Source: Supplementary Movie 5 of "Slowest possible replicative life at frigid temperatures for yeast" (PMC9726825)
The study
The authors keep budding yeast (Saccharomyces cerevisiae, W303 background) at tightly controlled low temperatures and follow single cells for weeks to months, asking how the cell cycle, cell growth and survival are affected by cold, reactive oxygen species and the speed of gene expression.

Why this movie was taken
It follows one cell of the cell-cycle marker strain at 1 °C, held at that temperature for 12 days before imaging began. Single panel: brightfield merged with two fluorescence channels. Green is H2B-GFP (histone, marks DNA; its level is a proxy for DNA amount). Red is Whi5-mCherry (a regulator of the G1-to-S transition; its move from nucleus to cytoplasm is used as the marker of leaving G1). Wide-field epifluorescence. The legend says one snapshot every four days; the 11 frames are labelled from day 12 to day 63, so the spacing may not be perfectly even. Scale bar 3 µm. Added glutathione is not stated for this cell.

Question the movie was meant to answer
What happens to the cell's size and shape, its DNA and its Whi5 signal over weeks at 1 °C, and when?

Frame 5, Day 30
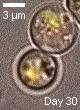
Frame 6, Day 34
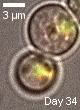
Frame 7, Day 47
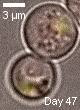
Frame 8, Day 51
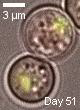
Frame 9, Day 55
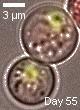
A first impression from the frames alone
Both cells pass the size at which the mother first budded, yet keep Whi5 nuclear and do not bud. Seen: the mother was about 5.9 µm unbudded at day 16 and 6.3 µm with a bud at day 20. The daughter reached about 6.1 µm by day 47 and 6.3 to 6.4 µm later, and the mother reached nearly 8 µm; neither budded through day 63. Known: growth in G1 normally promotes Start, partly by lowering Whi5 concentration relative to activators. Inference: because the newborn daughter behaves like the mother, the failure is probably not just replicative age or excessive size. Something changed with time in the cold, such as lower Cln3 output, lasting damage, or nutrient signalling. The first Start may instead have used cyclins or mRNAs made before cooling, though 16 to 20 days makes that a weak guess.

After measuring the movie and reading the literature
Cold yeast divides once, then grows without budding
In the one pair of cells filmed at 1 °C, mother and daughter kept enlarging for a month after one division, with the brake protein Whi5 in their nuclei and no new bud, which the source paper already reports as the usual outcome at this temperature.

What cannot be tested comes first: this is one mother and one daughter in the only 1 °C movie, and no cause was measured in them. Filming beyond day 63, Cln3 levels, or rewarming would be needed, and the tool budget is spent.

A yeast cell normally commits to division once it has grown enough; Whi5, which holds back commitment, then leaves the nucleus and a bud appears. The first reader noted that this happened once at 1 °C, after which both cells grew past the mother's budding size without doing it again.

Most of that is seen. Whi5 was concentrated in the nucleus on days 12-16, evenly spread on days 20-25 while the bud grew, and nuclear again in 2 of 2 cells in 7 of 7 frames from day 30 to 63. Days 20-25 prove that the measure can see an exit. No later frame shows a new bud. The mother exceeded her budding size of 6.0-6.4 µm in 7 of 7 frames, reaching about 7.5-8 µm by day 59. The daughter did so clearly by neither measure before day 51, in 4 of 7 frames, and by only 0-6%, within fitting error. The size claim therefore stands for one cell and is marginal for the other. Days 34-47 were not shown.

The companion movies, all at 5 °C, disagree with any simple size rule. One cell left G1 three times, from about 6.7, 6.8 and 7.7 µm. Another grew from 6.5 to 8.2 µm with Whi5 nuclear from its second frame on. Two movies without Whi5 also show growth without budding.

The paper already reports the core. The legend states that both cells remain in G1 for the following month, and Fig. 5a shows the pair. Supplementary Fig. 31 reports under 2% of cells replicating once in 51 days at 1 °C and none twice; Fig. 32 shows non-dividing cells doubling in size in about 42 days. Only the comparison with this mother's own budding size is missing.

The daughter's wait argues against replicative age or excess size as the sole cause. It does not show that something changed with time in the cold: if Start is rare at 1 °C, one success and two long waits are ordinary. Reactive oxygen, low Cln3 and damage all remain untested here. The nearest outside result is G1 arrest with nuclear Whi5 and low Cln3 in ageing yeast.

One weak lead, the mother's falling nuclear Whi5, is undercut by falling H2B, clipping and a noisy Whi5/H2B ratio. The finding is ordinary for this study.

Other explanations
These are not mutually exclusive; figures are my judgement that each contributes.

1. Very long but finite G1, cut off by the end of filming: about 50%. For: G1 >51 days at 1 °C in Fig. 5a; the daughter has been at budding size only about 12-16 days; the mother's earlier G1 was not fully filmed. Against: nothing measured. Untested; needs longer imaging.

2. Progressive decline with time in cold (low Cln3, proteostasis loss, damage, ageing medium): about 30%. For: successive 5 °C divisions slow without glutathione (Suppl. Fig. 26, text); ageing yeast arrest in G1 with low nuclear Cln3 (PMC6744273). Against: no need for it if Start is simply rare. Untested.

3. Excess size impairs Start: about 20% for the mother, under 10% for the daughter. For: oversized yeast enter S late (PMC6386581). Against: Movie 3's cell restarts at about 7.7 µm at 5 °C; the daughter is only at the mother's budding size.

4. First Start used pre-cold cyclins or mRNA: under 10%. Against: budding came after at least 16 days at 1 °C, and new mRNA accumulates within tens of hours (Fig. 5b). Stable proteins not excluded. Untested.

5. Artefact (H2B bleed-through, autofluorescence, hidden bud): under 5%. Against: bright H2B with no nuclear Whi5 on days 20-25; separate Whi5 panel agrees.

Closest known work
Nearest is the source itself.
- PMC9726825 (source, opened): same movie, same G1 stay with growth. Left as new: only the comparison with this mother's budding size, in one clear cell.
- PMC6744273 (opened): nearest outside paper. Ageing yeast mothers grow, keep Whi5 nuclear and arrest in G1, with low nuclear Cln3. Differs: warm, replicatively old mothers, mechanism measured. Left as new: a cold case including one newborn daughter, mechanism unknown.
- PMC6386581 (opened): yeast made oversized by a G1 block enter S late and induce CLN2 slowly. Differs: forced block, warm.
- PMC3658268 (abstract only): after shift to low metal, mothers keep dividing while daughters arrest in G1, with Whi5 required. Differs: here both wait.
- PMC8592568 and PMC9284753 (abstracts only): Whi5 concentration may not drive Start; relevant to the weak lead.
- PMC6141824 (abstract only): genetics of near-freezing tolerance, no single-cell cycle data in the abstract.

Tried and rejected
- Automatic scale-bar reading in Movie 3 failed (3 µm cells); redone with the bar at 37 px.
- H2B as a DNA measure in Movie 5: rejected, green clips on days 12-25 and varies later.
- Whi5/H2B as a bleaching-corrected Whi5 trend: too noisy, and it weakens the Whi5-fall reading.
- Day-16 and day-63 mother circle fits treated as unreliable (halo/crop, defocus ring).
- Bud Whi5 on days 20-25 discarded: the green maximum there is spill from the mother.
- A general rule that cells past a given size stop budding in cold: rejected by Movie 3.
- Two last searches for near-freezing Whi5/G1 work showed no other single-cell study; this is not an exhaustive search.

